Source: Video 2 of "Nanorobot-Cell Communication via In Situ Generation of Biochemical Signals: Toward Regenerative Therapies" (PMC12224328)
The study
The authors make Au-SiO2 nanoparticles ("nanorobots") whose gold catalyses both glucose oxidation, which yields H2O2, and H2O2 decomposition. They add them to cultured HT1080 human fibrosarcoma cells and test whether they affect cell behaviour.

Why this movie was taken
It belongs to the "random walk" assay, in which sparsely seeded, unstained living cells are followed to measure movement and proliferation separately. The opening card reads "HT-1080 cells treated with 6.25 µg/ml nanorobots", the lower of two doses used. Imaging is holographic incoherent-light-source quantitative phase imaging (10× objective), with no fluorescent marker. Colour is dry mass density, from about 0 (black) through blue, green and red to 2.3 pg/µm² at the top of the colour bar. Images were taken every 30 min over 24 h; the clock in the last frame reads 24:00 hours. Scale bar 100 µm. The last frame shows one panel; it is unsure whether the file also contains other conditions.

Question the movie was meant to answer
How do individual cells move, change shape and divide over 24 h with nanorobots present?

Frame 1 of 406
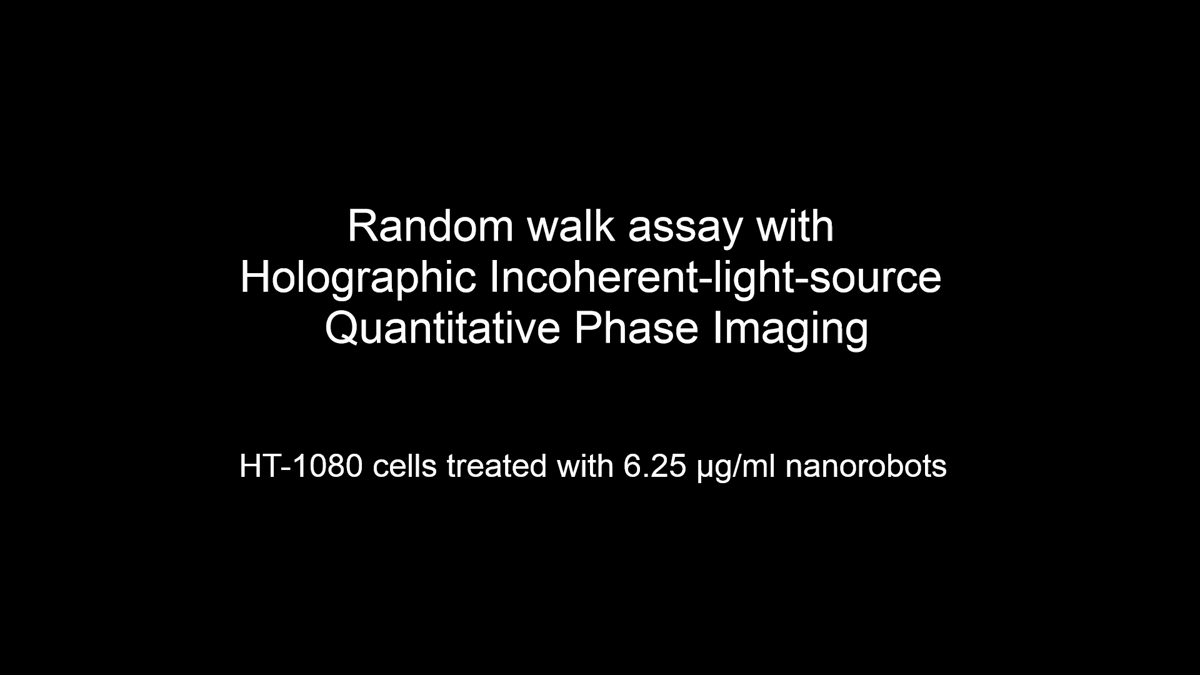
HT1080 fibrosarcoma cells are the living system here: mesenchymal tumour cells that crawl singly over a substrate. In such cells, actin polymerisation pushes out a leading lamella, integrin adhesions grip the surface, and myosin II contraction pulls up the rear. When a cell enters mitosis, it loosens most of its adhesions, rounds up, splits and respreads as two daughters. Quantitative phase imaging reads dry mass per area, mostly protein, so a thin lamella should register low, the thicker cell body higher, and a rounded cell highest. A high value alone will therefore not separate mitosis from detachment or death; the outcome must decide.

The added Au-SiO2 particles oxidise glucose on their gold, making H2O2, and also break H2O2 down. Net peroxide near a cell could thus be small. In other cells, low H2O2 tunes migration and growth signalling, whereas high H2O2 arrests or kills. Sparse seeding lets movement and division be followed cell by cell over 24 h, here at the lower dose, 6.25 µg/ml.

This opening frame is only a title card naming the assay and treatment. It shows no cells, so their starting shape, density and health are still unknown, and any nanorobot effect will need an untreated comparison.

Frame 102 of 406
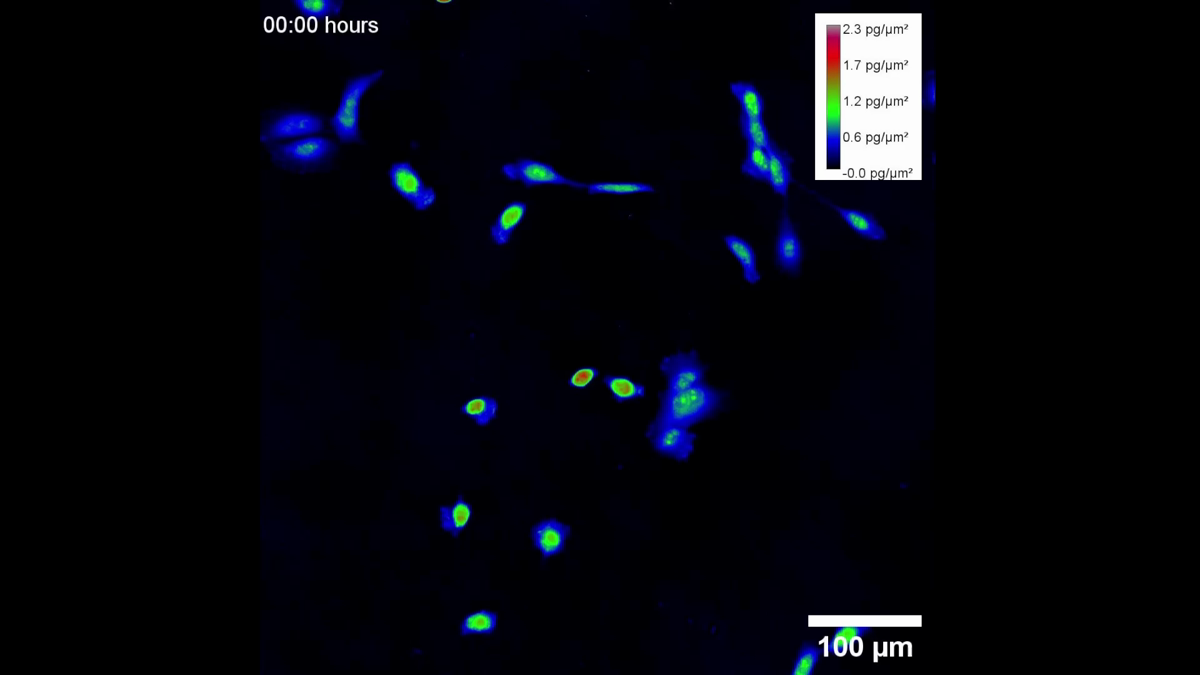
At time zero the HT1080 cells are already attached and many are polarised, so the assay starts with a crawling population that varies in how far it has spread. About two dozen are in view. The elongated cells have thin margins below about 0.6 pg/µm² and a thicker central region near 1, the low lamella and higher body expected of an adherent cell. Two cells trail fine tails toward a four-cell chain, with broad ends facing away. They are probably leaving it with their rears still attached, although an intercellular bridge is possible.

Others are compact, their centres reaching about 1.2-1.7 pg/µm², and most keep a small thin protrusion. That suggests partial spreading or contraction more than full mitotic rounding. The two dense neighbours beside the three-cell cluster could be recent daughters, but one time point cannot show this. Nor can it show any nanorobot effect: these shapes are the baseline.

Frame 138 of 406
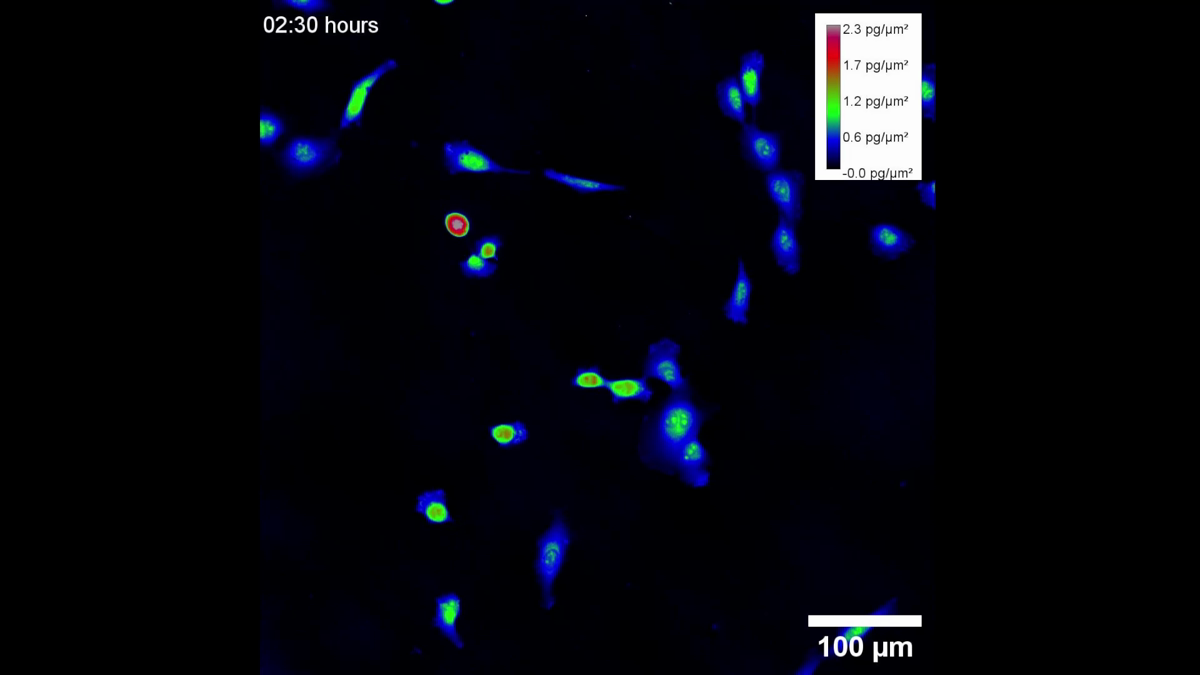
HT1080 cells are both crawling and dividing in the first 2.5 h. One compact cell, after gradual thickening, is a sphere above 1.7 pg/µm² at 2:00. By 2:30 it is replaced by two small adjoining cells with thin margins, so it rounded, divided and began respreading. Its polarised neighbour, still trailing a tail at 2:00, is a near-spherical cell reaching about 2.3 pg/µm² by 2:30. It has probably entered mitosis, with adhesions released and cortical actomyosin tension rounding it, but only division will rule out damage.

Elsewhere, the leader of the tail-linked pair advances about 60 µm and its link breaks, as expected when rear contraction overcomes adhesion. One tailed cell beside the chain also breaks free, but the other stays attached, so only one left as I suggested. A compact cell below them flattens and elongates, thinning by redistributing its mass. The dose evidently permits motility and division here; whether it changes their rates is unknown.

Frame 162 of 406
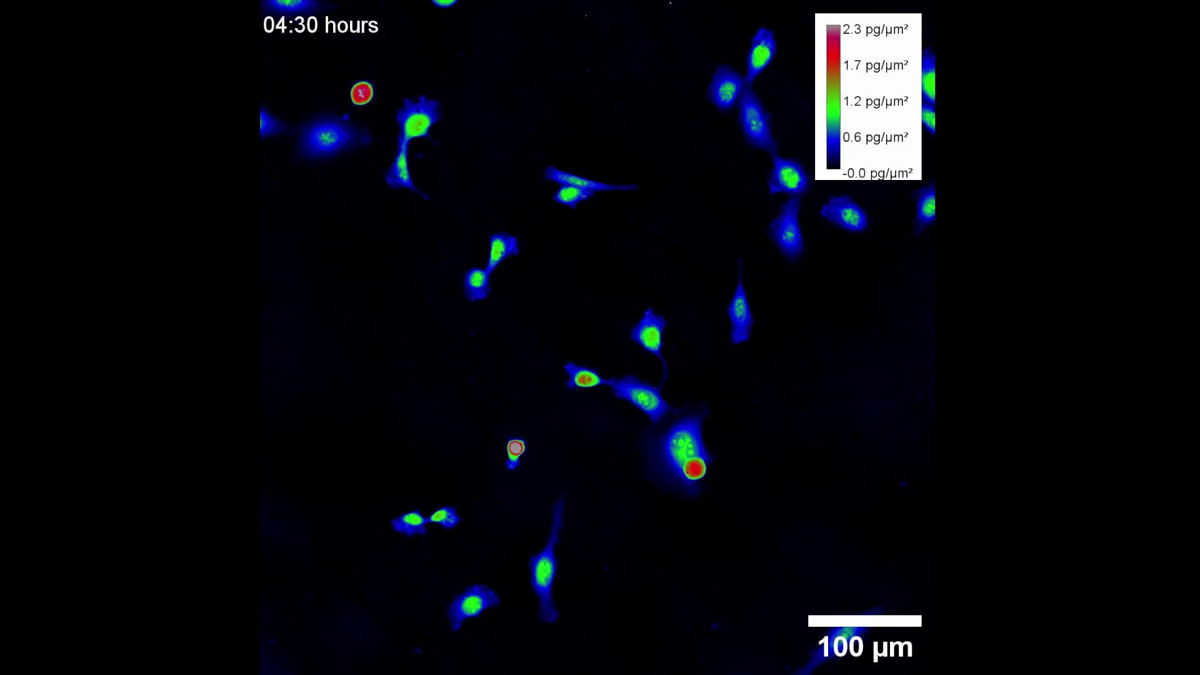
HT1080 cells keep cycling and scattering at this dose. The dense sphere I suspected of mitosis has split into two by 3:00, which settles damage against division. One daughter crawls away, drawing out a long thin link that is gone by 4:00. That link may be the cytokinetic bridge, whose loss would fit abscission, or a retraction fibre; 30 min sampling cannot say. A neighbour, probably an older daughter, travels to the thin elongated cell.

A compact cell below shows the clearest sequence: round at 3:00, furrowed at 3:30 as a contractile ring would do, then two daughters extending lamellae at opposite ends by 4:30, as adhesion returns.

Between 4:00 and 4:30 the long, thick cell and the smallest member of the three-cell cluster each become dense spheres, probably entering mitosis. Another cell, round at 4:00, now exceeds 2 pg/µm² yet is small and carries a protrusion, so mitosis, contraction or death remains open. The cluster's upper cell crawls off, trailing a thin tail.

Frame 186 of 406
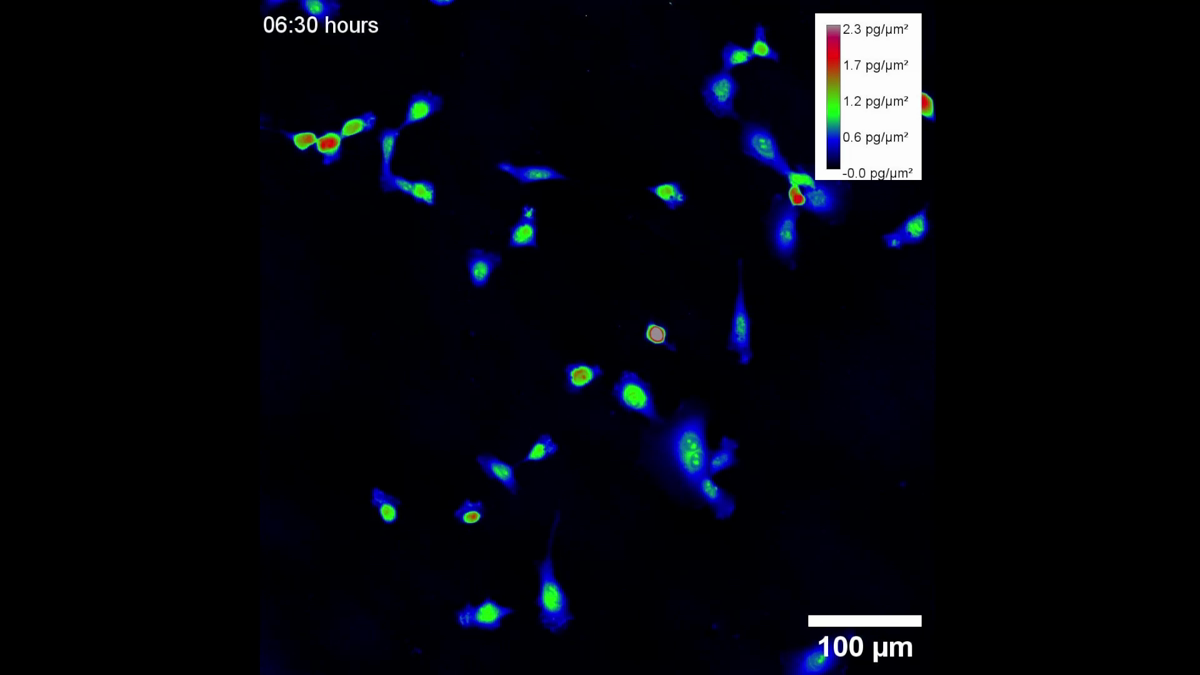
HT1080 cells go through a run of divisions, so at this dose mitosis proceeds to cytokinesis in many of them. The small, very dense cell I left open was mitotic: it is two cells by 5:00 and they have respread and moved apart by 6:30. The sphere beside the large flat cell has also split by 5:00, and its thin daughters now extend away. The upper partner of the tailed pair thickens, becomes two dense lobes at 5:30, then two flattening daughters. The chain's top cell is a sphere at 6:00 and a pair by 6:30. The thick cell lower in the chain is replaced by two uneven bodies, one above 1.7 pg/µm², so it probably divides too. The upper-left sphere is two-lobed at 5:30, with a dense bar in each half like separating chromosome sets; by 6:30 three bodies replace it and its contracting neighbour, so it has divided.

Motility resumes between divisions: the compact cell beside the elongated one apparently glides along it and travels about 90 µm in 2 h, showing that contact is not lasting adhesion.

The cell that shed its tail rounds by 5:30, then shrinks and exceeds 2 pg/µm² without dividing; mitosis or death remains possible.

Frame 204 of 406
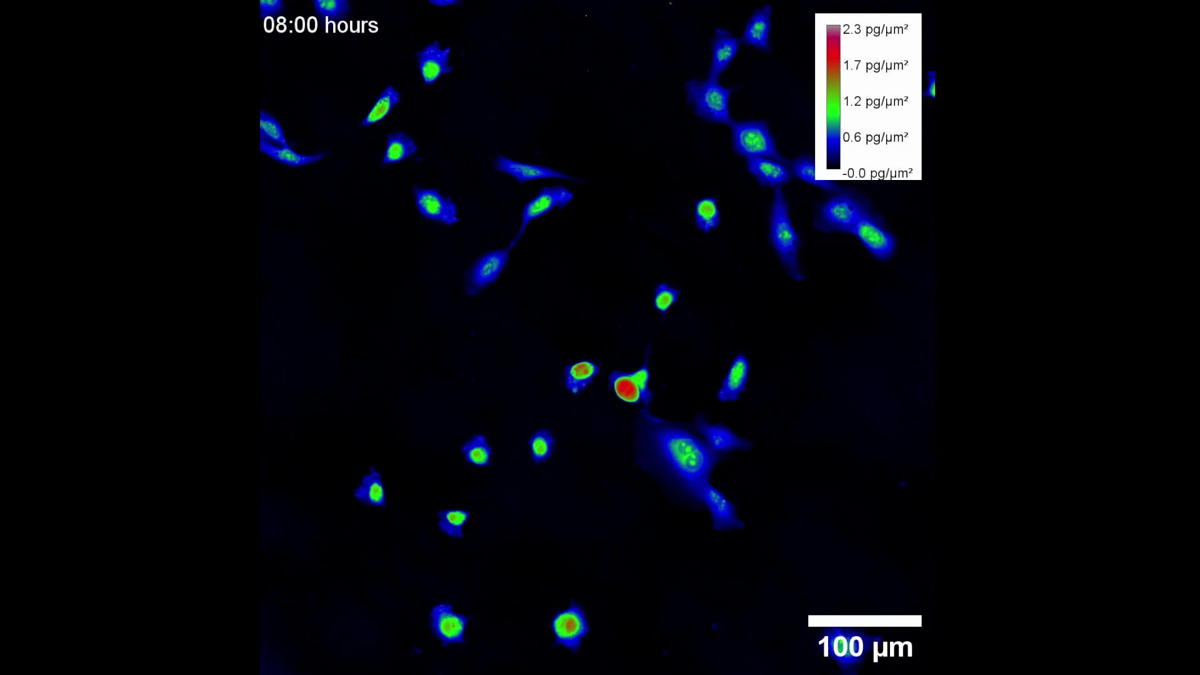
HT1080 cells complete two more divisions here and rebuild migratory shapes afterward. The small dense cell I left open was mitotic: by 7:00 it is two unequally thick daughters, by 7:30 they have moved apart on a thin link, and by 8:00 they are separate. That suggests cytokinesis followed by traction from newly formed adhesions. One daughter ends against a neighbour that has rounded and thickened past 1.7 pg/µm², perhaps entering mitosis, though contraction is possible. In the chain, the two uneven bodies round off at 7:00 and flatten by 7:30, confirming that division.

At upper left two dense bodies flatten into thin cells while their compact partner leaves. The partner holds about 300 pg, roughly half the earlier sphere's 570 pg, so it is probably one daughter, and the thin pair its sister and the old neighbour. Two single cells lose long tails and shorten, one near the large flat cell by 7:30, the lowest by 8:00. Rear release with myosin contraction would do this, thickening each body without adding mass.

Several small cells are now compact, with short protrusions. A lull in polarity or mild stress could explain this; without an untreated control, peroxide cannot be blamed.

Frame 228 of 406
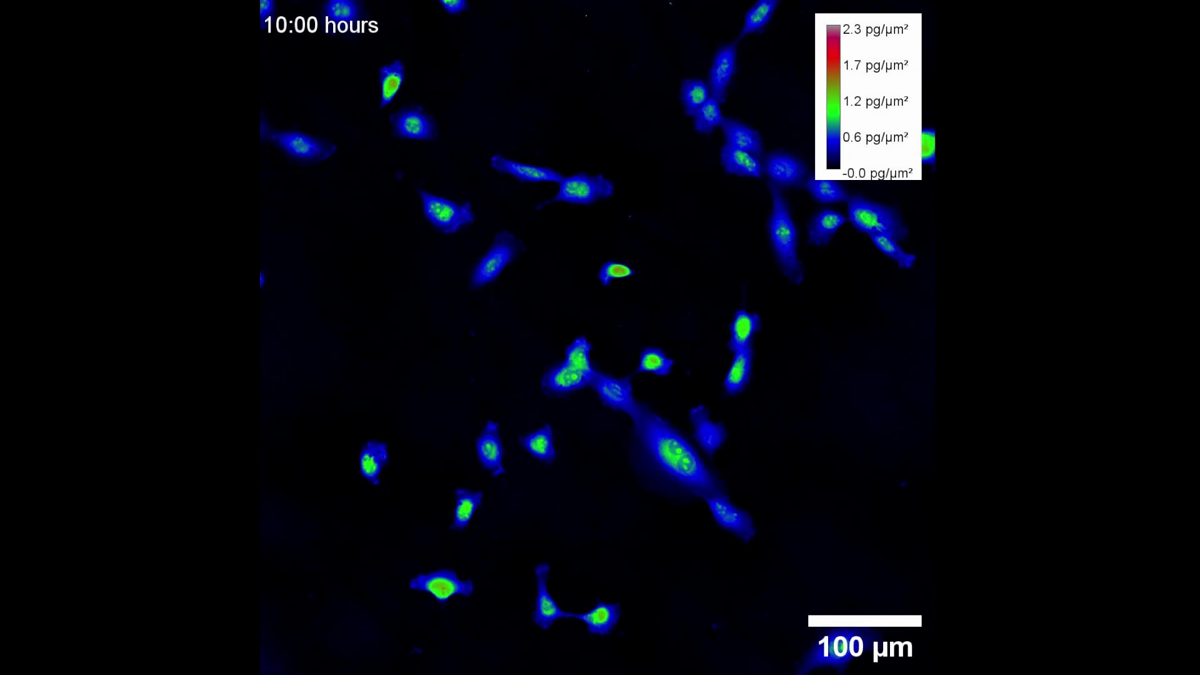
HT1080 cells go through about five divisions in two hours, so this dose is not blocking mitosis or cytokinesis. The dense sphere beside the large flat cell was mitotic: by 8:30 it has become two crowded cells that then spread. Two cells in and beside the chain each become a dense pair by 8:30, and the chain's upper cell follows at 9:30; all flatten afterwards.

The clearest case, near the bottom, is an adherent cell at 8:30, a sphere above 2 pg/µm² at 9:00, two daughters at 9:30, and by 10:00 spreading daughters still joined by a thin link, probably the intercellular bridge. Its earlier compaction may thus have been preparation for mitosis, not only rear contraction.

A compact cell crawls about 110 µm behind a persistent leading lamella until it meets the elongated cell. Several compact cells re-extend protrusions, which weakens my suggestion of stress.

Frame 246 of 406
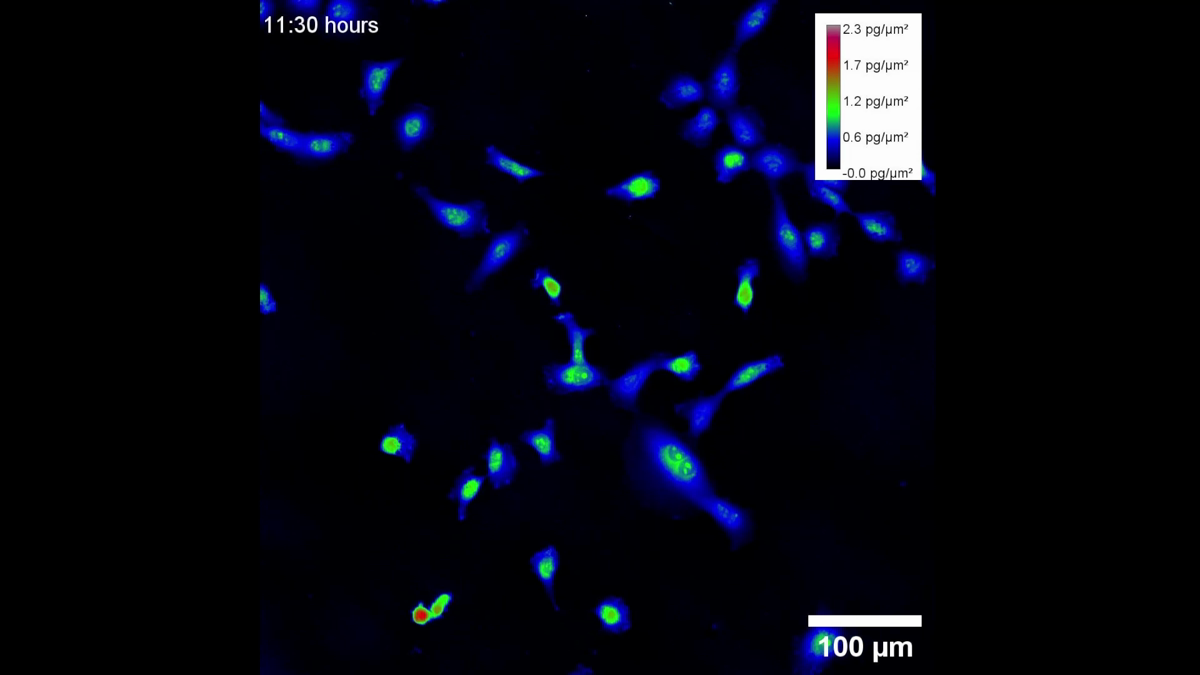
HT1080 cells keep dividing while earlier daughters scatter. The bottom-left cell, still anchored by two thin arms at 10:00, is a sphere at 10:30, stays round past 2 pg/µm² at 11:00, and is two touching, still dense bodies by 11:30. Mitosis with fresh cytokinesis is the likely reading; their unequal shapes probably reflect one respreading first, but later flattening must confirm that. A cell below the chain is also a dense sphere at 10:30 and is replaced by flatter cells at 11:00, so it probably divided; crowding obscures which are its daughters.

The daughters formed near the bottom by 9:30 lose their link between 11:00 and 11:30, leaving one with a tail, which suits abscission or traction-driven rupture. The vertical pair crawls apart on a similar thread until it disappears; the upper cell then shortens and thickens, as rear recoil would cause.

Contacts turn over too: a thin cell leaves the large flat one but keeps touching a compact neighbour. The large cell hardly moves, so motility varies within one treatment.

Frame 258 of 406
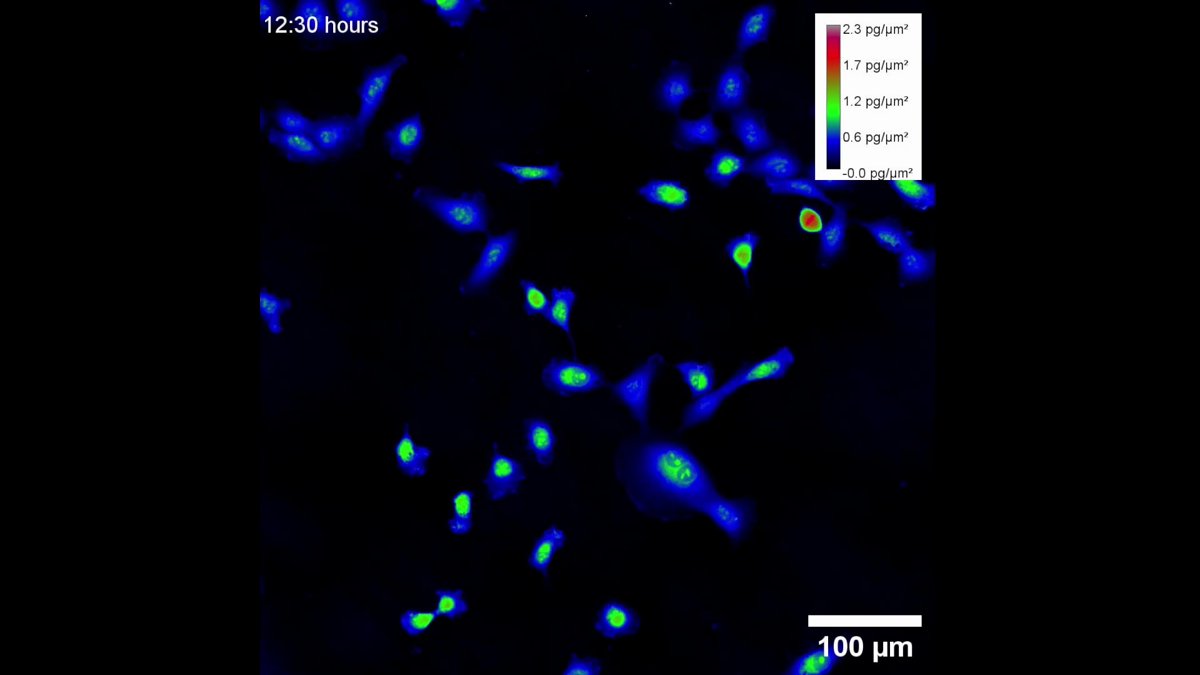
HT1080 cells finish one division, and another cell probably enters mitosis. The dense bottom-left pair becomes two similar bodies near 1.2 pg/µm² by 12:00, then puts out thin lamellae by 12:30 while still touching. This confirms the division and fits one daughter simply having respread first. The spindle-shaped cell hanging below the chain is still spread at 12:00, but by 12:30 a compact ovoid above 1.7 pg/µm² sits in its place. So it rounded within one sampling interval, probably by releasing adhesions and stiffening its cortex; the outcome must exclude damage.

Migration continues by extension and rear retraction. A compact cell moves about 35 µm toward its lamella, drawing out a tail that then shortens. The thin cell above the nucleolus-bearing cell pulls away, leaving only a fine thread, and shortens beside a denser neighbour, as contraction against a held rear would do. The compact cell beside the thin spread cell leaves it for the elongated pair, again showing brief contacts. The large flat cell shows two adjacent round nuclear profiles, each with its own dense nucleoli, so it is in interphase and apparently binucleate.

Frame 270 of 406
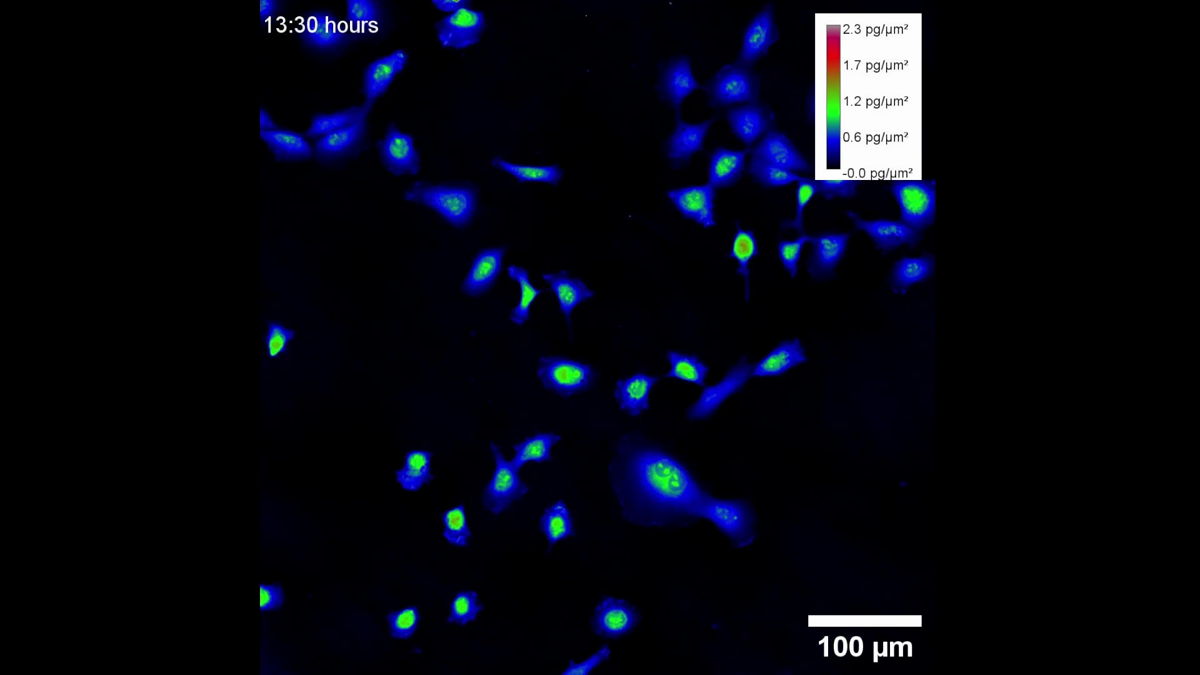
HT1080 cells complete another division, and the new daughters separate at once. The dense ovoid below the chain was mitotic: by 13:00 two small bodies lie about 40 µm apart in its place, and by 13:30 they are about 50 µm apart, each with thin protrusions. Such speed suggests that adhesion and traction returned as cytokinesis ended; the upper daughter's tail may be a bridge remnant or a retraction fibre. The bottom-left daughters also lose contact by 13:30.

The thin spread cell beside the nucleolus-bearing cell releases its long arms and contracts into a compact body near 1 pg/µm², so its mass is gathered up, not newly made. The pair above it pulls apart on a stretching thread, one cell drawn into two opposed arms, probably competing protrusions. Two lower cells make contact instead.

A tailed cell below the chain has thickened yet keeps its tail, so mitotic entry remains only possible.

